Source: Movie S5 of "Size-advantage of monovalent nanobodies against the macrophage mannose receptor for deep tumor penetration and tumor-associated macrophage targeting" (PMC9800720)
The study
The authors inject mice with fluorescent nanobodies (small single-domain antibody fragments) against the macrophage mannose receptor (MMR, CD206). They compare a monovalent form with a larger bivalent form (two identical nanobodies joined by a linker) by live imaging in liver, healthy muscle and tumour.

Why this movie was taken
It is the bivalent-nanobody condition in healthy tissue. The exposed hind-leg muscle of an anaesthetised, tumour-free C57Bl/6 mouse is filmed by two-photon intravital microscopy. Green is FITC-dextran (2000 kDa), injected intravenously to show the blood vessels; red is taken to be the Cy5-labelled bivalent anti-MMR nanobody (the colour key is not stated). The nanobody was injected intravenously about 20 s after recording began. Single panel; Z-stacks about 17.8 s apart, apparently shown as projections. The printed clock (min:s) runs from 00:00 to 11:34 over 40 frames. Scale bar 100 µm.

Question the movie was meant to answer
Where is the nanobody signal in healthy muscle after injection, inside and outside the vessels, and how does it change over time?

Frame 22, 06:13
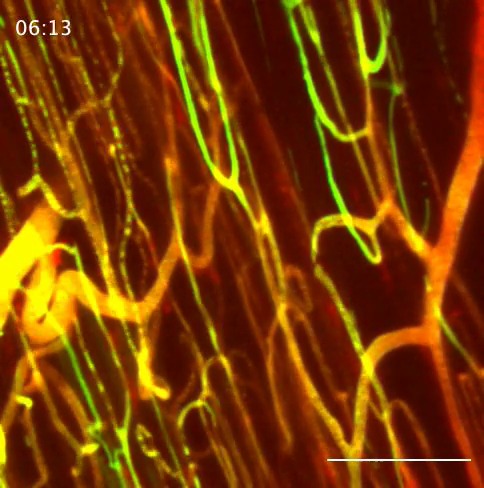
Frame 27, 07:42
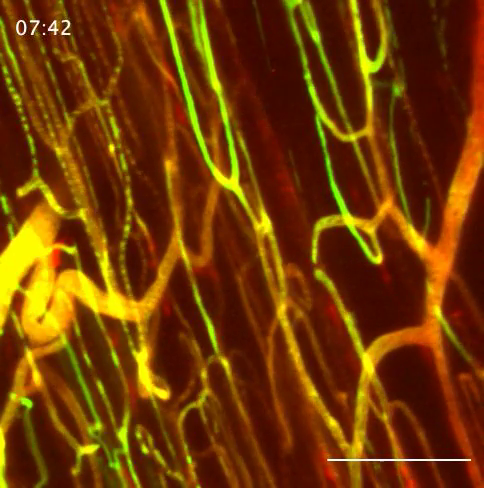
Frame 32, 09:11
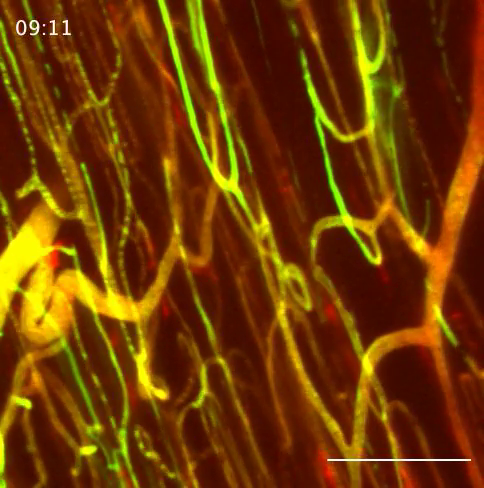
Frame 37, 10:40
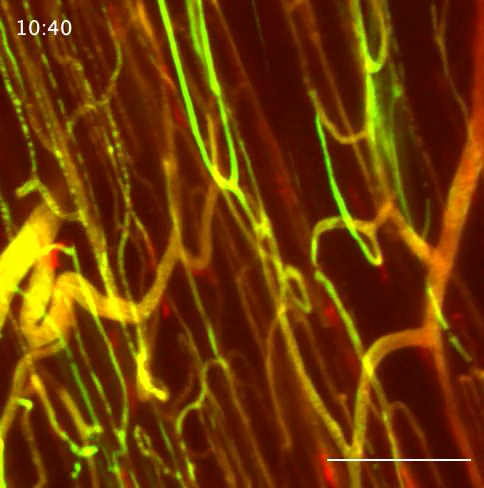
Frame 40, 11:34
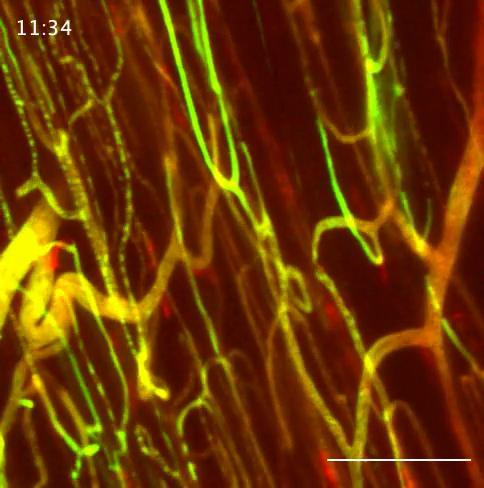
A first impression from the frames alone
Local extravascular dextran spread begins one stack after a flow shift. Seen: at 07:42 the segment fills with dextran-rich plasma. From 08:00 a diffuse dextran haze lies beside it, then grows along the fibre axis and persists to the end. It carries little nanobody. Established: healthy continuous muscle capillaries should retain 2000 kDa dextran. Inference: a local wall failure, or one already present and exposed when pressure rose, probably let plasma into the narrow space between fibres. Filling of an out-of-focus vessel or lymphatic, or dextran entering a damaged fibre, could look similar.

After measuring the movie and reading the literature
One capillary probably leaks in healthy muscle
In one of three healthy-muscle movies, about eight minutes in, one short capillary segment fills with dextran-rich plasma and within about one image stack a haze of very large dextran spreads beside it along the muscle fibre and lasts to the end, most simply a single local vessel leak.

The deciding tests, separate z-planes and a wall or fibre marker, cannot be run on this projected movie, so "leak" is an inference from one event in one of three muscle movies.

Healthy muscle capillaries should hold a 2000 kDa dextran. Below a U-shaped hairpin at upper right, a segment carrying modest dextran brightens abruptly around 07:42: green goes 98, 160, 216 in three stacks. The strip beside it, 18-20 over the preceding stacks, rises to 25, 49, 62 and 83 and ends at 101, while remote tissue stays at 9-10. Registration moves by less than a pixel and sharpness is flat, so this is not drift or focus. It is the largest connected green gain in the field.

The haze mostly behaves like escaped fluid. It has soft edges and surrounds existing capillaries without visible cell shadows. Its front arrives later down the fibre, about 60 µm in 53 s, and is limited across the fibre. That pace fits diffusion as well as flow. The delay after the segment fills is zero to one stack, no finer.

Some measurements go the other way. The haze inside the hairpin fades to near its starting value, the axial profile dips and recovers, the lower end weakens in the last two frames, and slow green creep preceded the step. These leave room for an out-of-focus vessel or lymphatic; I put extravasation at about 75%.

The segment comes to match the hairpin limb above it, while the vessel below is unchanged at that moment. A plasma shift is therefore seen; that it caused or exposed a leak is timing alone. Red in the haze rises no more than green bleed-through would give, agreeing with "little nanobody", but clipped green and clearing red prevent calling it selective.

No equivalent appears in the five other movies opened (S4, S6-S9); S6, with heavy motion and refilling tubes, is a weak negative. With skin removed, the leg fixed under a coverslip and 820 nm scanning, injury from surgery or imaging is the default cause, untested.

The paper's Figure 3A shows the haze at 11:34 without comment, and its plots concern nanobody only. Local dextran bursts in exposed mouse muscle are already reported, in fMLP-inflamed cremaster venules (PMC5976979). What is left is one apparent capillary, a much larger dextran and no added inflammatory agent: a new case of a known kind. Its use is mainly as a quality warning, since vessels were masked by dextran threshold, an effect I did not test.

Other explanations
1. Filling of an out-of-focus vessel or lymphatic: about 13%. For: sum projection, some streaks in the haze, and the hairpin-interior signal comes and goes. Against: soft edges, no cell shadows seen, irregular shape on both sides of existing capillaries, advancing front. Decisive test (z-planes) cannot be run.
2. Dextran inside a damaged fibre: about 5%. For: strip shape along the fibre. Would still need a leak. Not testable here.
3. Local autofluorescence or laser burn: about 4%. For: green only at 820 nm. Against: front-like spread from a vessel that gains dextran in the same stack.
4. Drift, focus, display or compression: about 3%. Registration, sharpness and remote background are flat across the event.
Within the leak reading, diffusion versus pressure-driven flow is open: x²/4t is about 17 µm²/s, the order expected for free diffusion of such a dextran (approximate, established knowledge).

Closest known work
PMC5976979 (opened in passages), nearest: two-photon imaging of exposed mouse cremaster muscle; local, transient bursts of dextran from one site of a vessel, repeating at that site. Same: sudden focal dextran outflow in exposed muscle while neighbouring wall stays intact. Different: venules, fMLP inflammation, Texas Red dextran of 70 kDa that spreads and fades. Left as new here: one apparent capillary, no added inflammatory agent, 2000 kDa dextran, most of it staying for about 3.5 min; a single example.
PMC6048163 (opened in passages): live dextran leakage at discrete sites after VEGFA; keeps laser power low to avoid photodamage. Different stimulus.
PMC11406265 (not opened; abstract opening): capillary injury made by two-photon irradiation in brain; a lead for a laser cause only.
PMC4368817 (not opened): electroporation-induced leakage of 70 and 2000 kDa dextran in skin.

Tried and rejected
Drift or focus change as cause: rejected. Broad-patch detector on six movies: finds the main event as the largest gain here, but in S6, S8 and S9 it also flags vessels, so it is not specific; judged together with frames. Missing red as proof of size-selective leakage: rejected because of bleed-through, clipping and limb plasma already relatively poor in nanobody. Front speed to separate flow from diffusion: inconclusive. First parent-vessel run printed nothing, repeated in a check. My own first wording that the haze persists monotonically and never drains: withdrawn, since the hairpin-interior part fades. Nine literature searches gave no closer match than those named.

